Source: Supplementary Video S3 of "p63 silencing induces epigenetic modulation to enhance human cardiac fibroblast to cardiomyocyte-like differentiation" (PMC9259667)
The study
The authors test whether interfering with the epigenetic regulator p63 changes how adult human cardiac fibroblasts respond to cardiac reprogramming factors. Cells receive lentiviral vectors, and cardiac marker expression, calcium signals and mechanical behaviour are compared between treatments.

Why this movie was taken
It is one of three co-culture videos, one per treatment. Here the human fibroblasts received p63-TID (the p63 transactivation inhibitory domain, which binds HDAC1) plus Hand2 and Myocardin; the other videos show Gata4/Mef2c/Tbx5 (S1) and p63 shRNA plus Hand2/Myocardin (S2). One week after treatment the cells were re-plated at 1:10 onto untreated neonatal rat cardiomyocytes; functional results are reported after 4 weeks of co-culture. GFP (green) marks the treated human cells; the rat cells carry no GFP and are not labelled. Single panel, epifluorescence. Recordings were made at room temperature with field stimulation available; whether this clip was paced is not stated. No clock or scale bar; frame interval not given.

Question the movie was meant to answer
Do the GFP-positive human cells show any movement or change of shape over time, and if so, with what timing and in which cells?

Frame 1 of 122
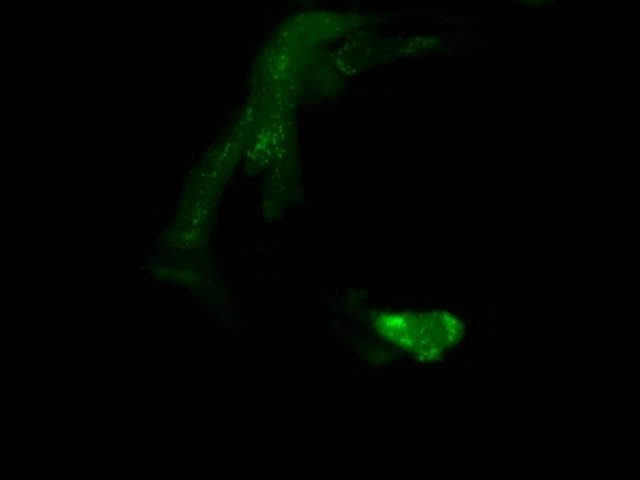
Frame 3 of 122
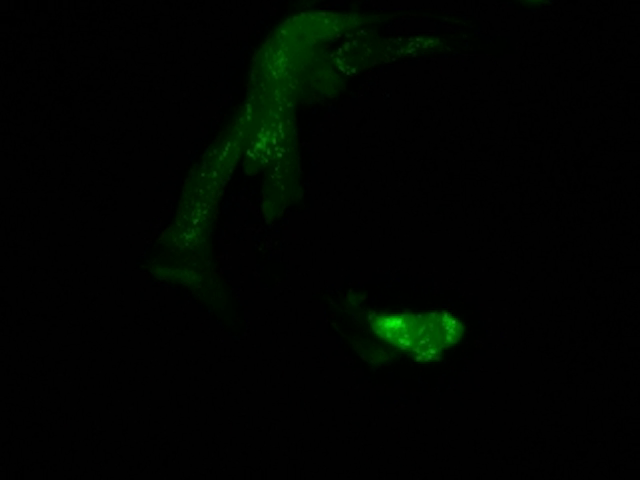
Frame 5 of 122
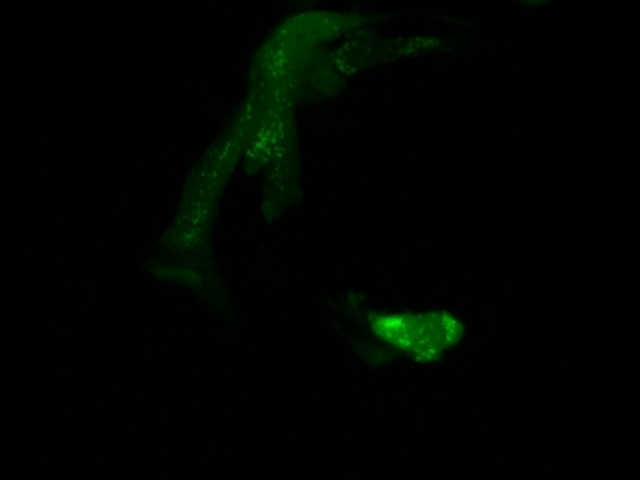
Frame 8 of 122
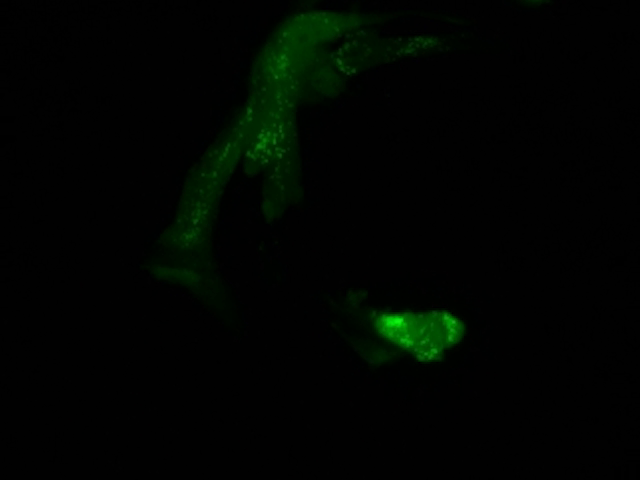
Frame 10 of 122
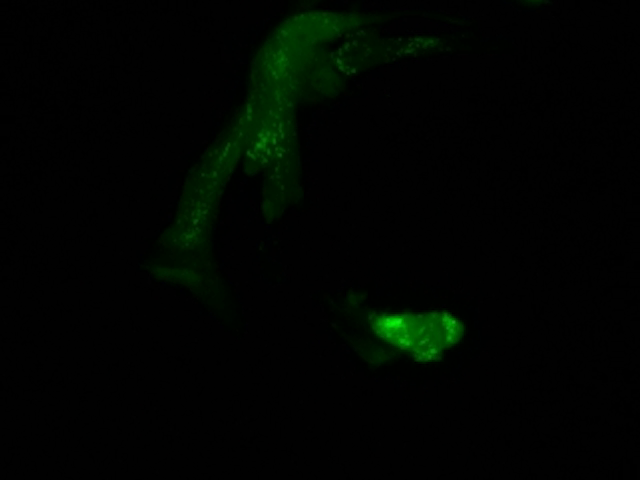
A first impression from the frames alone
Separate human cells deform in step across a dark gap, in different directions. The compact cell and the bend of the long-cell group make matching reversible strokes with no visible GFP-positive bridge between them, and both shorten by about 2% together. Different directions and a nearly still splayed end exclude dish drift. The set of directions may hold hidden information: if one unseen rat muscle patch pulls both groups, their displacement vectors should point toward or away from a common region of the dark space. If each human cell contracts itself, each should show its own strain centre.

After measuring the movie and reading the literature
Two human cell groups move with one beat
In one field, two separate groups of treated human heart fibroblasts move once per beat in different directions, one slightly later than the other in 7 of 7 beats, and no single pulling point explains both; the movie cannot show whether the cells contract or are dragged by unseen rat cells.

Whether these human cells contract or are dragged is not settled by the movie; that comes first. Treated green fibroblasts sit on beating rat heart cells that carry no label. The first reader saw two separate green groups move together in different directions and asked if one hidden rat patch pulls both.

The motion is real. Frames 68-122 replay the start, leaving seven beats. The compact cell moves left and down by about 2 pixels, the bend left and up by about 2.4, the lower leg hardly at all and the foot to the right. An injected uniform shift is read back within 0.02 pixel at nearly all patches, so the differences are not a tracking error.

'In step' needs correction. The groups share every beat (r=0.94), but the long group trails by about 0.05 beat, with one sign in 7 of 7 beats; parts of the compact group show no lag. 'Both shorten by 2%' is incomplete: one axis shortens by about 3% and another lengthens by 2-3%. For the bend, net area change differs between methods.

The direction test speaks against one common patch. In 7 of 7 beats a joint centre fails (32-45 degrees), while each group has its own stable centre: the left margin of the compact cell and the outer edge of the bend. Two rat sites or two contracting human groups both predict this.

The sister movies are mixed. In S2, 9 of 10 specks move more than the cell-body patch and one stays still, so the field is not shifting as a whole. But of five specks with a valid nearby cell margin, one moves more than that margin, one the same and three less. This weakens the case for dragging, and where the specks sit is unknown. In S1 the green cells are still, but so is the green-poor texture, to about 0.1 pixel. If that texture is rat cells, S1 cannot show that treated cells fail to follow a beating neighbour.

The paper reports same-beat contraction, never independent, and prints this field in Fig. 5A. I found no direction, lag or dragging test there or in the supplement. The nearest other opened paper, from the same laboratory, uses the same design. I put dragging at 55% and active contraction at 30%. The finding covers one field and two groups. It is mainly a caution: same-beat motion alone does not prove contraction. Labelled rat cells with traction imaging, or untreated GFP fibroblasts on visibly beating rat cells, would decide.

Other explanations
1. Human cells contract actively, triggered by the rat layer (authors' reading), about 30%. For: separate centres in 7 of 7 beats; local compression at both margins; motion in S2 mostly falls off from the cell tip (4 of 5 valid specks equal or less); paper reports calcium transients in GFP+ cells, not visible here. Against: compact cell shears at near-constant area; bend moves most at its outer edge; outside specks move more than the S2 body patch in 9 of 10.

2. One hidden rat patch pulls both, about 5%. Against: joint centre fails in 7 of 7. For: with the phase sign reversed, a shared region near (520,280) fits loosely (0.84).

3. A mixture (weak contraction plus dragging), about 9%; not separable here.

4. Stage, focus or encoding artefact, about 1%. Against: opposite directions, a still speck (0.45 px) and clean injection test.

Not exclusive of these: a thin invisible bridge between groups; faint S3 gap specks move weakly (r 0.68 at best). The lag could be viscoelastic delay instead of later activation; untested.

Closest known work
Nearest opened: PMC9259667 (source): same field and same-beat movement, read as contraction. Left as new: directions, two centres, between-group lag, near-constant-area shear of the compact cell, uninformative stillness of S1.
PMC8604927 (opened, passages; same laboratory, 2021): same design with rat ETV2+GMT fibroblasts, about 3% contract synchronously, none independently; no passive-motion control in the passages found.
PMC3123623 (opened, passages): electrical delay of 0.7-6 ms between two cardiomyocytes joined by a fibroblast; electrical, not deformation, and not comparable without a clock.
PMC4632504 (opened, passages): fibroblast-cardiomyocyte coupling by impedance; bulk.
PMC6895104, PMC7511828 (abstracts only): motion and strain mapping of beating cardiomyocyte sheets.
PMC3176459 (not in the open collection): mechanical coupling of myofibroblasts and cardiomyocytes, title only.

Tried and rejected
One convergence point: fails in 7 of 7 beats. Stage drift: rejected. Frames 68-122 as extra beats: a replay. Waveform asymmetry to find the contraction phase: undecided. My own stronger claim that outside specks prove dragging in S2: weakened, since only 1 of 5 valid specks exceeds its nearest cell margin. The brightness-binned S2 map also shows no clear trend (3.55, 3.01, 2.94, 2.81, 3.31 px from dim to bright). The first speck centroids gave 5 of 7 above the body patch, one below (1.37) and one still; the low one was a cluster whose motion a check measures as 3.8 px, so the count depends on method. Rat texture in S3 dark areas: none seen (a check picture; its printed numbers were lost and the analyses redone). Gap specks in S3: too noisy. S2 lag: aliased. Pacing: unclear without a clock. S1 rhythm: none; injected 0.25 px is clear, 0.1 px marginal (0.076 v native peak 0.070).

